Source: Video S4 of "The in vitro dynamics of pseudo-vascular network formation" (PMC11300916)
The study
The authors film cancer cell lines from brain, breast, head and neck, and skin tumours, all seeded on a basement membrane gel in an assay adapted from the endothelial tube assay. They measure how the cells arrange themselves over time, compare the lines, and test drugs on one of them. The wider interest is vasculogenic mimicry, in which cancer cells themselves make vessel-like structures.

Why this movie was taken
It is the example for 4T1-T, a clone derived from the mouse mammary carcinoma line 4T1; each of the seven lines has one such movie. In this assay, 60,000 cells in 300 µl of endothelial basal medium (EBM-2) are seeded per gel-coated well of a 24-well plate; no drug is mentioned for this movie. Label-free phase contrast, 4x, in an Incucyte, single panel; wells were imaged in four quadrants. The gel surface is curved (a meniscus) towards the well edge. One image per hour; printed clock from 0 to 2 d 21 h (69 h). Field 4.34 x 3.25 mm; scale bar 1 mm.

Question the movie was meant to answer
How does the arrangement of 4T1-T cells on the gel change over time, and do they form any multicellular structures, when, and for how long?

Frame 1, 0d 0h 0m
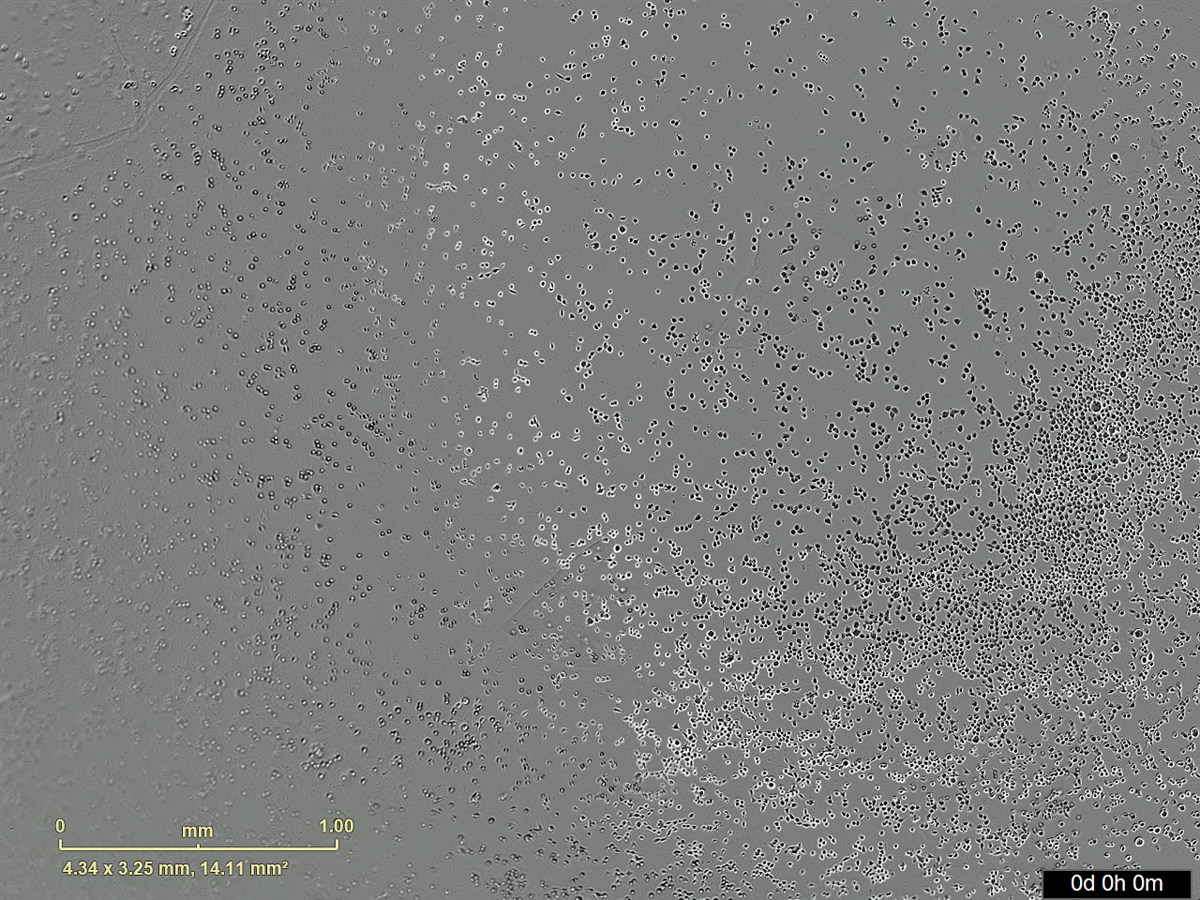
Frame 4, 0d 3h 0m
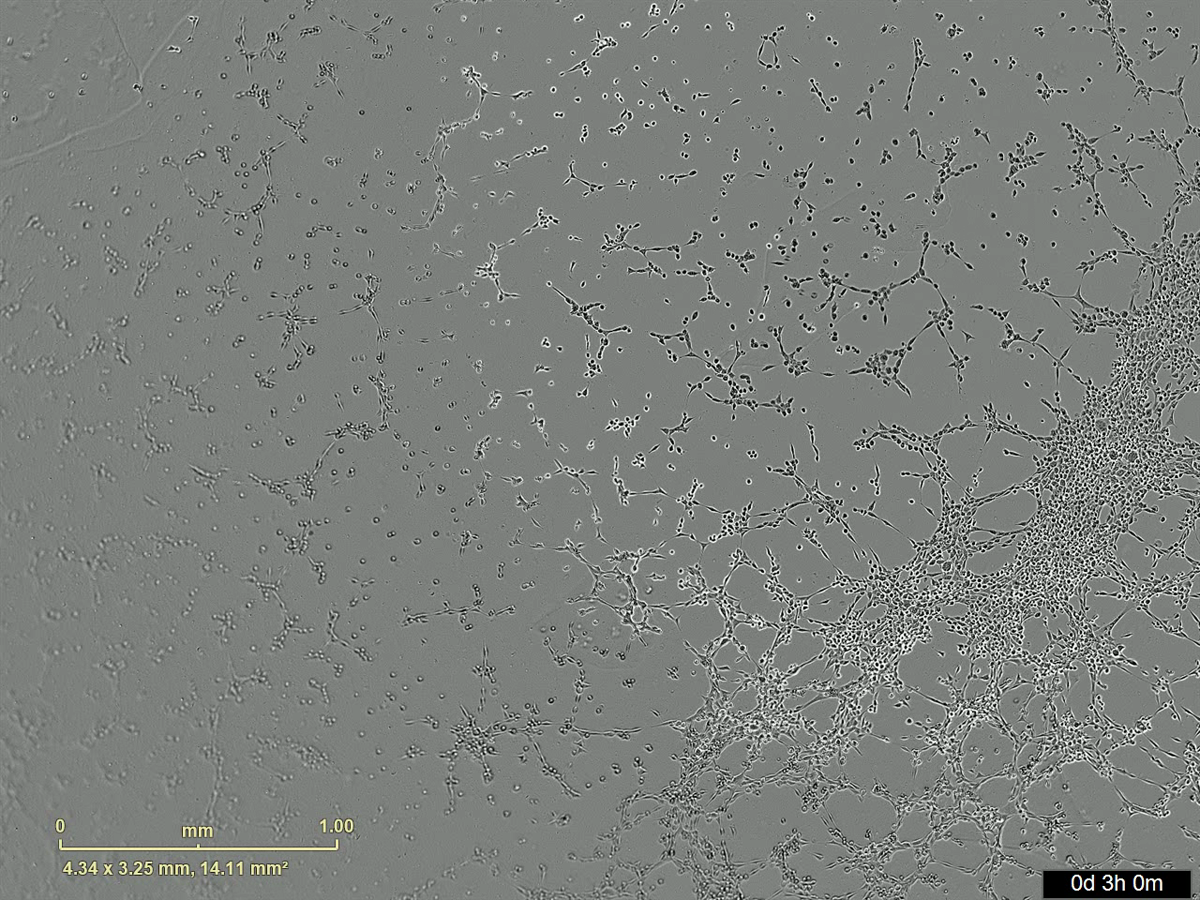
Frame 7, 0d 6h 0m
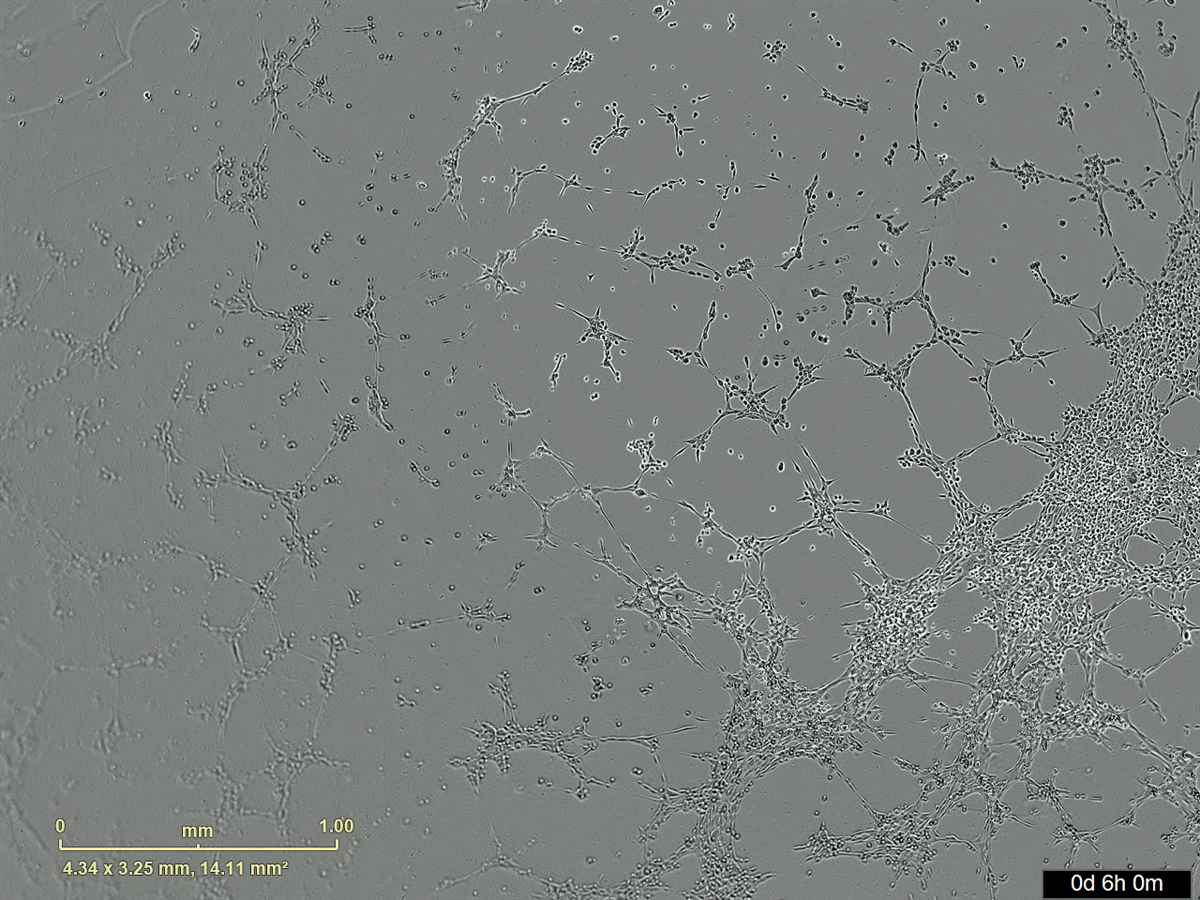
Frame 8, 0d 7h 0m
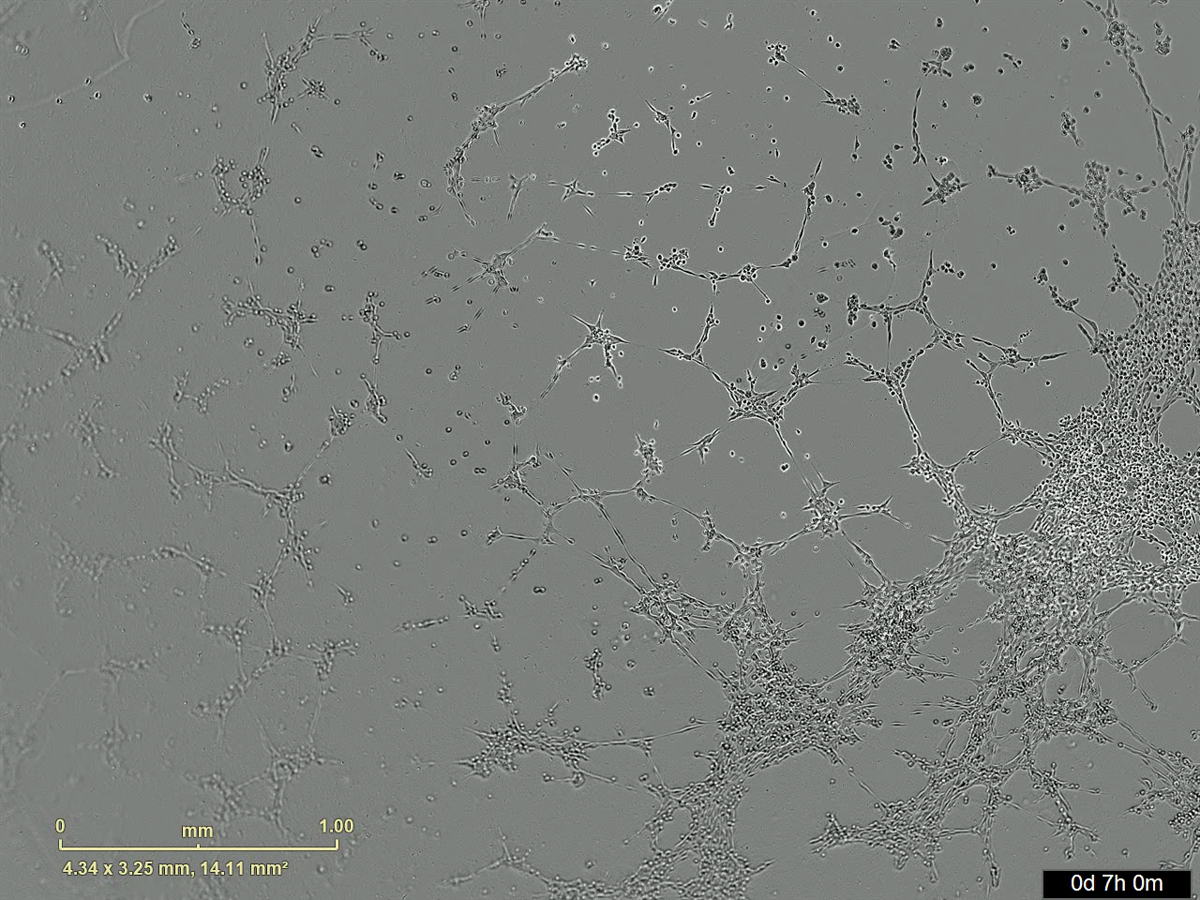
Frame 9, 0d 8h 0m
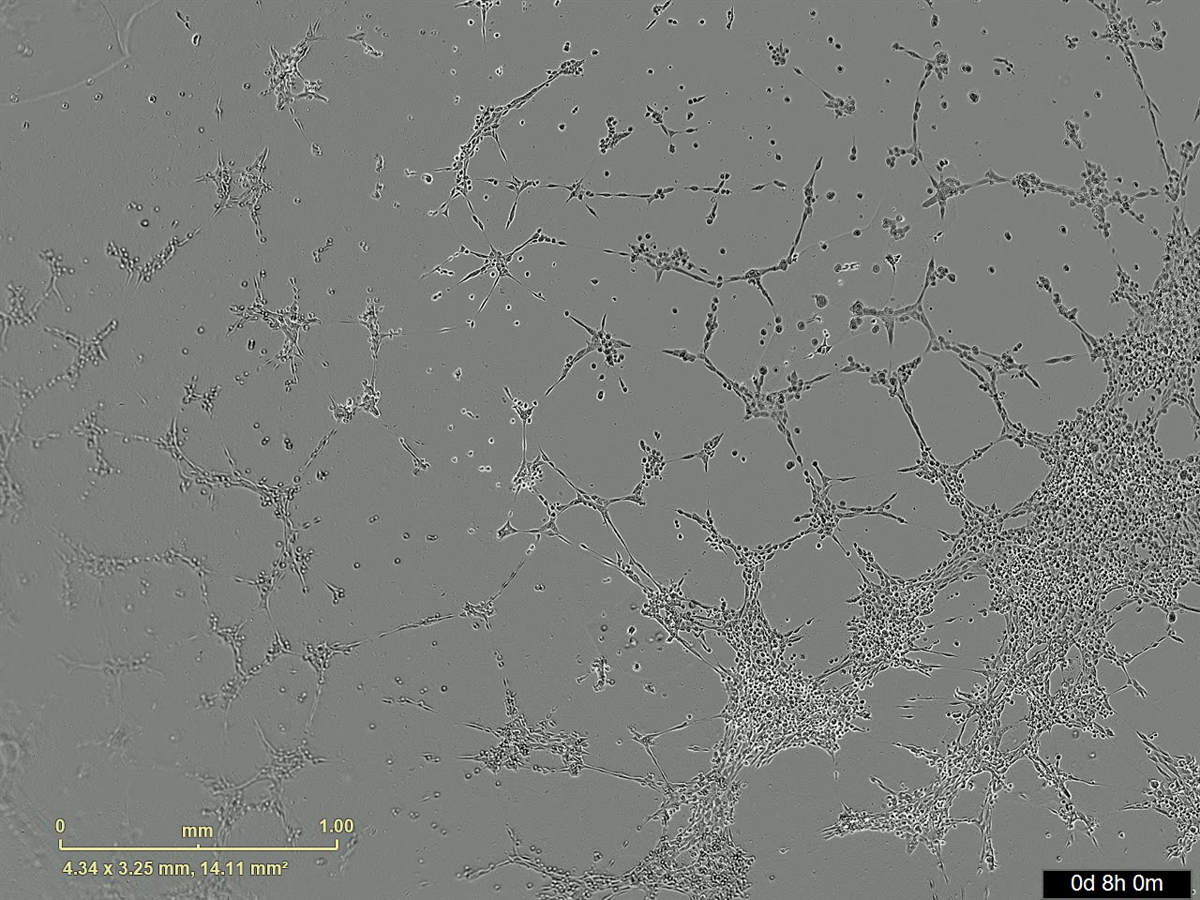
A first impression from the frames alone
Graded collective inflow carries even unlinked round cells before the network matures. Seen: in the first hours cells on both sides of the band shift toward it, faster nearby than far away (note 1: about 30 versus 3-7 µm/h), and round, unlinked cells move too. Inference: the dense cells may haul the shared gel, so sparse cells are repositioned by neighbours they do not touch. Drift down the meniscus or gel settling could mimic part of this, although inflow from both sides is harder to explain by a single slope.

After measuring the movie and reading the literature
Tumour cells and their gel converge on crowd
In the first three hours of this one movie, mouse breast tumour cells, including 30 near-crowd steps of round cells touching no neighbour, shift toward the most crowded strip, and on one side the gel surface shifts with them; that the crowd pulls the gel is likely but was not tested.

The decisive tests, beads, a myosin inhibitor and a cell-free well, are absent from this material, so what pulls is untested. What follows concerns one well and three hourly steps.

4T1-T cells seeded unevenly on a basement membrane gel converge on the densest strip from the first hour. Coarse correlation shows flow from upper left, below and right. Isolated round cells nearer than 220 px move 5-7 px/h (17-27 µm/h) toward it, in 13 outer and 17 inner cell-steps, against about zero to 1 px/h beyond 320 px. The grading with distance is significant in 4 of 6 side-by-step tests. Some of the far motion the reader saw is probably drift.

Does the gel move? On the outer side, yes: cell-free texture moves toward the band in 3 of 3 steps, graded with distance (rho -0.58 to -0.67), though only 32 tiles lie near the band. With a frozen synthetic gel, 88% of tiles correctly read zero, an easier case than real images. In 98 bins, gel and cell motion correlate (r 0.54, 0.63). One gel crease advances about 35 px to frame 4 with one unlinked round pair at its tip; another pair about 60 px away moves only 11 px and later stops while the crease goes on.

On the inner side hauling is not established: cells move about 5 px/h, gel 0.6-1.7. Other measurements also went against the reading: tile-by-tile correlation is weak, the affine divergence is not negative, and a fold at the top left moves away.

Traction by the crowd remains the best explanation (about 65% on the outer side), because cells converge from both sides and B16-F10, which forms networks only later, shows little gel strain in 5 of 7 steps tried. Gel settling, meniscus slope and crawling remain open. No other movie gives a clean repeat (0 of 5).

The source paper does not appear to report this; it crops the meniscus and analyses 4T1-T networks from 3 h (supplement figures read as captions only). Endothelial cells are already known to haul bead-labelled Matrigel while forming networks, and traction models drag matrix and cells together. What is left as new is the case: a cancer line, uneven seeding, and unlinked cells moving with the gel on one side.

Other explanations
1. Cells crawl or are attracted on a still gel: about 12% as sole cause. For: inner-side cells outrun the measured gel. Against: outer gel texture and the landmark move. As an addition to gel movement it is likely, especially on the inner side.
2. Sliding down the meniscus, or gel settling, swelling or thermal relaxation: about 18%. For: step 1 has a near-uniform shift; the band may lie near the meniscus foot; gel inflow is firmly measured on the outer side only. Against: cells come from both sides, grading persists over three steps, B16-F10 gel hardly deforms. No cell-free well excludes it.
3. Stage drift, refocus or lens effect: about 5%. Drift exists (medians change sign later), frame 5 is defocused. Neither makes cumulative converging motion.
4. Thin processes invisible at 4x linking the 'unlinked' cells: not excluded, compatible with hauling; would not move bare texture.
5. The landmark is a detached flap or pocket: plausible from frame 5; texture evidence is independent of it.

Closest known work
Nearest: PMC6327038 (opened). Endothelial cells on bead-labelled Matrigel actively deform and recruit the matrix during network assembly; deformation is largely permanent, bead paths are short and random on crosslinked gel; inhibitors were tested on synthetic fibres. Same: early matrix movement during network formation on basement membrane gel. Different: endothelial cells; in the passages read, no unlinked round cells carried toward a crowd.
PMC4133044 (opened): model paper describing the Manoussaki-Murray model, in which traction drags ECM and the associated endothelial cells. It already predicts the mechanism.
PMC10797481 (opened): endothelial cells displace fibrous matrix up to 250 µm away, and neighbours respond before contact. Active response, synthetic fibres.
PMC11118126 (opened): smooth muscle on Matrigel-collagen, traction-induced directed movement.
Left as new: only the case, a cancer line in a vasculogenic-mimicry assay with uneven seeding. Searches (titles, abstracts and openings only) showed no such report.

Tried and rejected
First gel-cell regression with strict masks: r -0.33 to 0.24, against the reading; few cells, integer shifts; replaced by sub-pixel tiles with a leak control, where tile-by-tile r is still only 0.01-0.54. Affine divergence of the gel field was slightly positive in steps 1-3, 0.0006-0.0041 per h, so it does not show convergence; tiles sample mainly outside the band and drop outliers. Cell-gel agreement in 4T1 was hardly better than shuffled. Top-left fold moves up and left, away from the band; unexplained. Reading the landmark as bulk gel to frame 8 was dropped because a nearby round pair stopped while it moved. Later frames measured only for overall spread.

